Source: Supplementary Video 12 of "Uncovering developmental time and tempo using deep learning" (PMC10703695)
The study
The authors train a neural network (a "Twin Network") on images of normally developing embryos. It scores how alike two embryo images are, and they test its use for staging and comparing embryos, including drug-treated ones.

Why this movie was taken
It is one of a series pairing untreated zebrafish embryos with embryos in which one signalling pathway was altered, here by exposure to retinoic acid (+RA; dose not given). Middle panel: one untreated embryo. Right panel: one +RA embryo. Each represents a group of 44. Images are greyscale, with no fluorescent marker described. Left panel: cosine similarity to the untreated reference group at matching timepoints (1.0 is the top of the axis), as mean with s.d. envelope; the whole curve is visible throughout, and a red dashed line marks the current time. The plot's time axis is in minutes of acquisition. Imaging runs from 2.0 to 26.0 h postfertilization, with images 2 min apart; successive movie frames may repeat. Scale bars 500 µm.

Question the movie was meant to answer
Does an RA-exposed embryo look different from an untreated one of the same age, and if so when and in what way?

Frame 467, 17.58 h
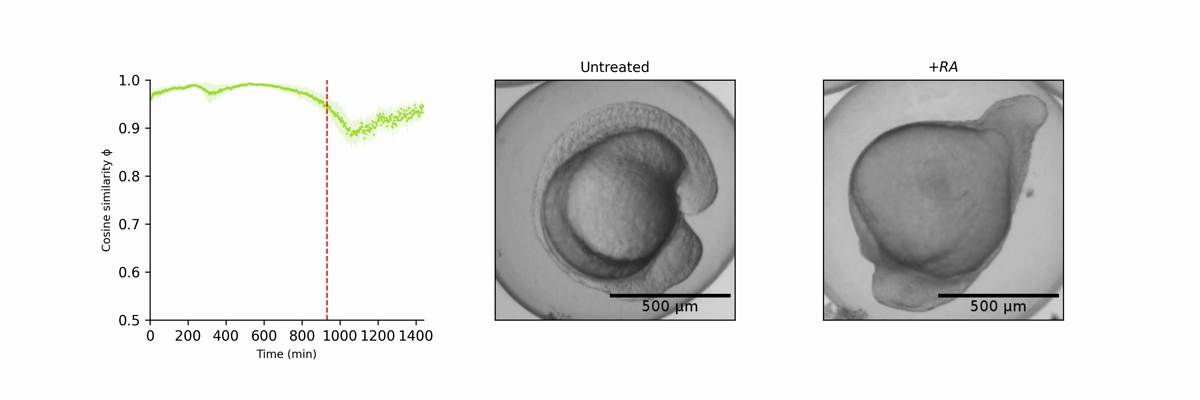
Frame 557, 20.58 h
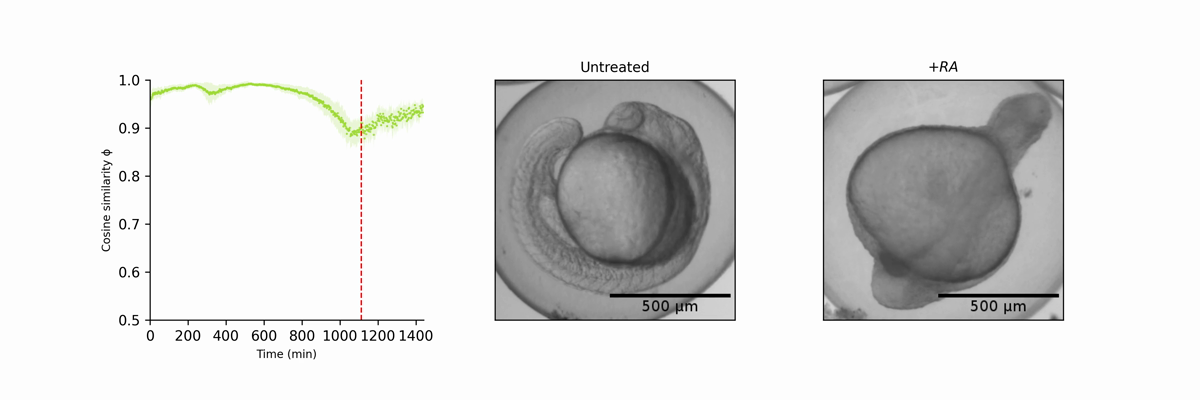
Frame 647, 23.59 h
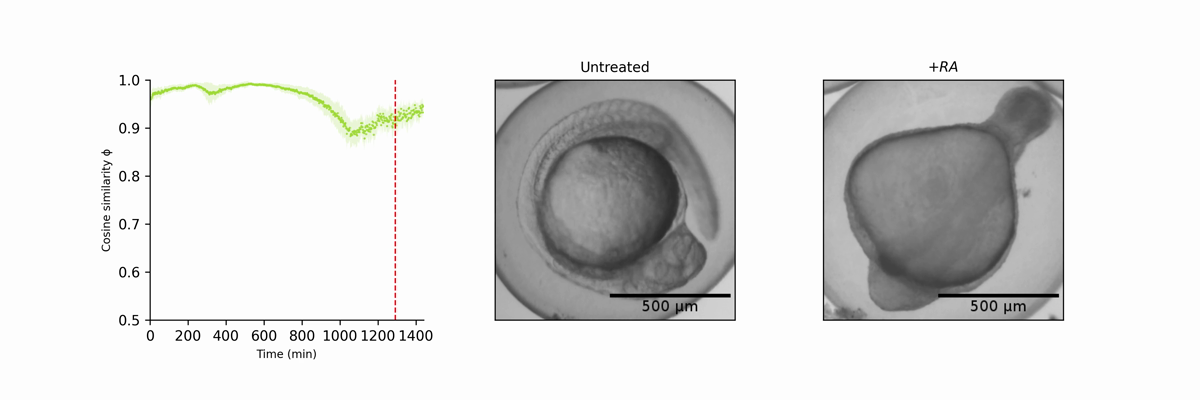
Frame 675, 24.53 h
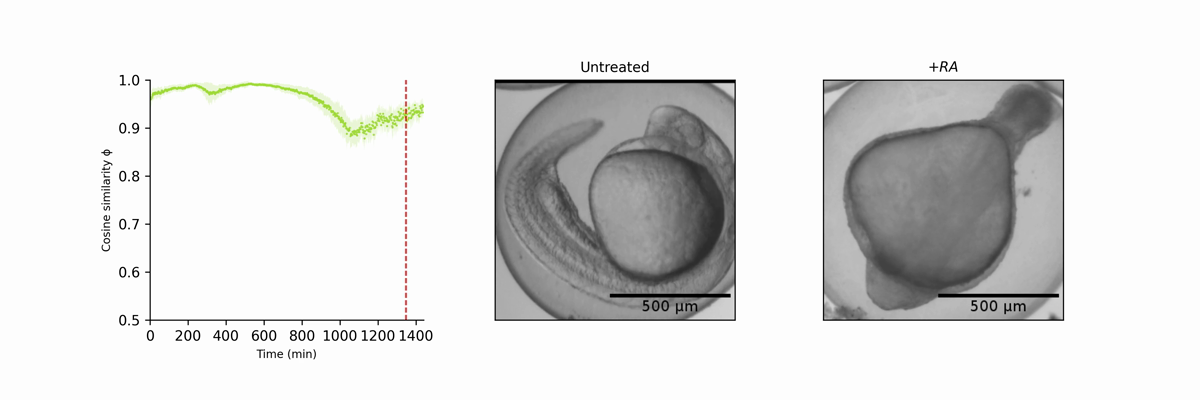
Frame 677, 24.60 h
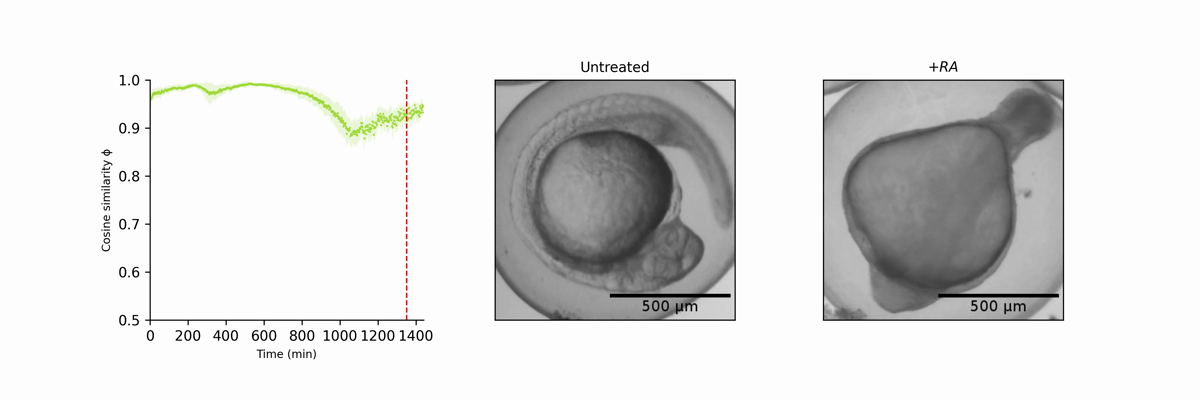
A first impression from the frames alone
The stump narrows at its base and darkens for hours while the rest of the embryo looks almost static. Seen: the projection is pale at 17.6 h. It develops a narrowed neck and becomes a steadily darker, rounded knob by 21-26 h, with no abrupt breakdown, while the pose does not change. Known: excess RA represses posterior Fgf/Wnt signalling and tbxta and can truncate the tail. Inference: a progenitor pool that stops extending but stays alive could compact, differentiate early or die slowly. The gradual course argues against sudden lysis. Pigment is unlikely to explain a change that starts this early. A thicker optical path as the tissue rounds up remains possible.

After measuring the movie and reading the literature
Stunted tail swells and darkens after retinoic acid
In the one retinoic-acid-treated zebrafish embryo shown, the short tail gradually became a dark, rounded knob over about eight hours; the movie shows the swelling and darkening but cannot tell thickening, cell death and a change of angle apart.

Two tests that would settle the cause, a cell-death stain and three-dimensional imaging, cannot be run on this movie, and only one RA embryo is available. What follows concerns that embryo (1 of 1).

The short tail is nearly clear at 17.6 h and dark by 26 h. Averaged over the whole projection its optical density rises 1.8-fold; at fixed spots in the knob, about three-fold. The rise is smooth. Background, debris and left yolk barely change, so lighting and display scaling are not the cause.

Two parts of the first description need correcting. The base does not keep narrowing. It slims until about 20 h, partly while the embryo rolls, then stays about 200 um wide, while the end of the tail swells from about 185 to 240 um. And the rest is not static. The embryo rolls at about 16.7-18.4 h, the yolk is drawn towards the tail, and the head region darkens too, by 1.4-fold. Darkening is strongest in the tail but not special to it.

Among four other treatments, one embryo each, none shows the same sustained change (0 of 4). The FGF-inhibited stump is opaque throughout, rising a little and falling again; the PCP-inhibited tail varies without trend in the frames that segmented well; the Wnt-inhibited tail stays clear; the BMP-inhibited embryo bursts.

The cause is untested. Darkness mixes thickness with density. I favour tissue piling up in a tail that cannot lengthen (0.5): the knob widens as it darkens, and the dark core is an internal U within a smooth rim that sheds nothing. Against this, the darkening exceeds the widening, and the head darkens as well. Opacity cannot rule out slow death (0.25), because the FGF-inhibited stump, which sheds cells, is just as dark. Curling towards the viewer (0.2) also remains open. These probabilities are judgements.

Fig. 4 plots whole-image similarity for the RA group and shows no RA embryo. The Supplementary Information contains nothing on RA-treated anatomy, nor did a keyword search of the review file. The nearest paper opened, EmbryoNet, already reports missing head structures and shortened tails after RA; a review states that RA arrests axial growth in fish through Wnt. What is left as new is a time course of darkening and swelling in a single stump, which their unseen videos may also show.

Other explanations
1. Slow cell death in the stump, about 0.25 as main cause. For: opaque tissue in a live zebrafish is a classic sign of death (established knowledge); the head base darkens as well; motion is low; the cell-shedding -FGF stump has the same opacity. Against: smooth outline, no shedding, no burst. The comparison with the burst -BMP mass (0.45-0.58) is weak, because the background there was only 125-157 grey levels. Needs TUNEL or acridine orange; not possible here.
2. Tilt or curling so the stump is seen more end-on, about 0.2. For: roll at frames 441-491, tip reaching the chorion, hook or U-shaped core. Against: most darkening follows the roll, and no shortening of the outline is seen, though chorion contact makes the length measure insensitive. Needs 3D imaging; not possible here.
3. Early differentiation or compaction of progenitors at constant thickness, about 0.05. Plausible because RA opposes Wnt in tail progenitors (PMC7843932). Needs markers; untested.
4. Lamp, focus, scaling or pigment, under 0.03. Background, debris and yolk steady; onset too early for melanin (established knowledge).

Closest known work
Nearest opened: PMC10250202 (EmbryoNet, image source; opened). Same: +RA embryos lack head structures and have shortened tails; treated from the 4-cell stage; has an RA video. Left as new: only the time course of late darkening and distal swelling, in one embryo. Its figures and videos could not be viewed, so they may show it.
PMC7843932 (review, opened). Same: RA arrests axial growth in fish by negative regulation of Wnt (citing Martin and Kimelman 2010, not opened). Differs: no passage on stump opacity or death was returned.
PMC12410486 (retinoid acitretin, opened). Same: strongly teratogenic and lethal to zebrafish embryos. Differs: scored at 5 days, no stump time course in passages read.
PMC5125711 (Cyp26-deficient zebrafish heart; abstract only). Same: excess RA lowers fgf8a. Differs: heart.
PMC12211557 (geraniol ectopic tail; abstract only). Same: links the RA pathway to tail shape. Differs: lowered RA pathway genes and split tails.
All 10 searches used; none returned a time course of stump opacity after RA.

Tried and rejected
Lamp drift and display scaling: background, debris and yolk steady. Integrated optical density as a test of tilt versus real gain: it rose, but the segmentation takes in halo and chorion and tissue moves into the region, so it is not used. Automatic neck and tip widths of checks were replaced by chorion-free cuts after overlays showed the contour locking onto the chorion. The -FGF stump box at frame 719 missed the stump (0.03) and is replaced by a check. Untreated head boxes include background and are not used. In a check the -PCP segmentation is missing at frames 491-511, is on trunk or head at 541, and spills onto the trunk at 651; the -Wnt region includes part of a fold. Opacity as a test of death fails, because the cell-shedding -FGF stump and the intact -PCP tail overlap in opacity. The group similarity curve cannot test the knob.

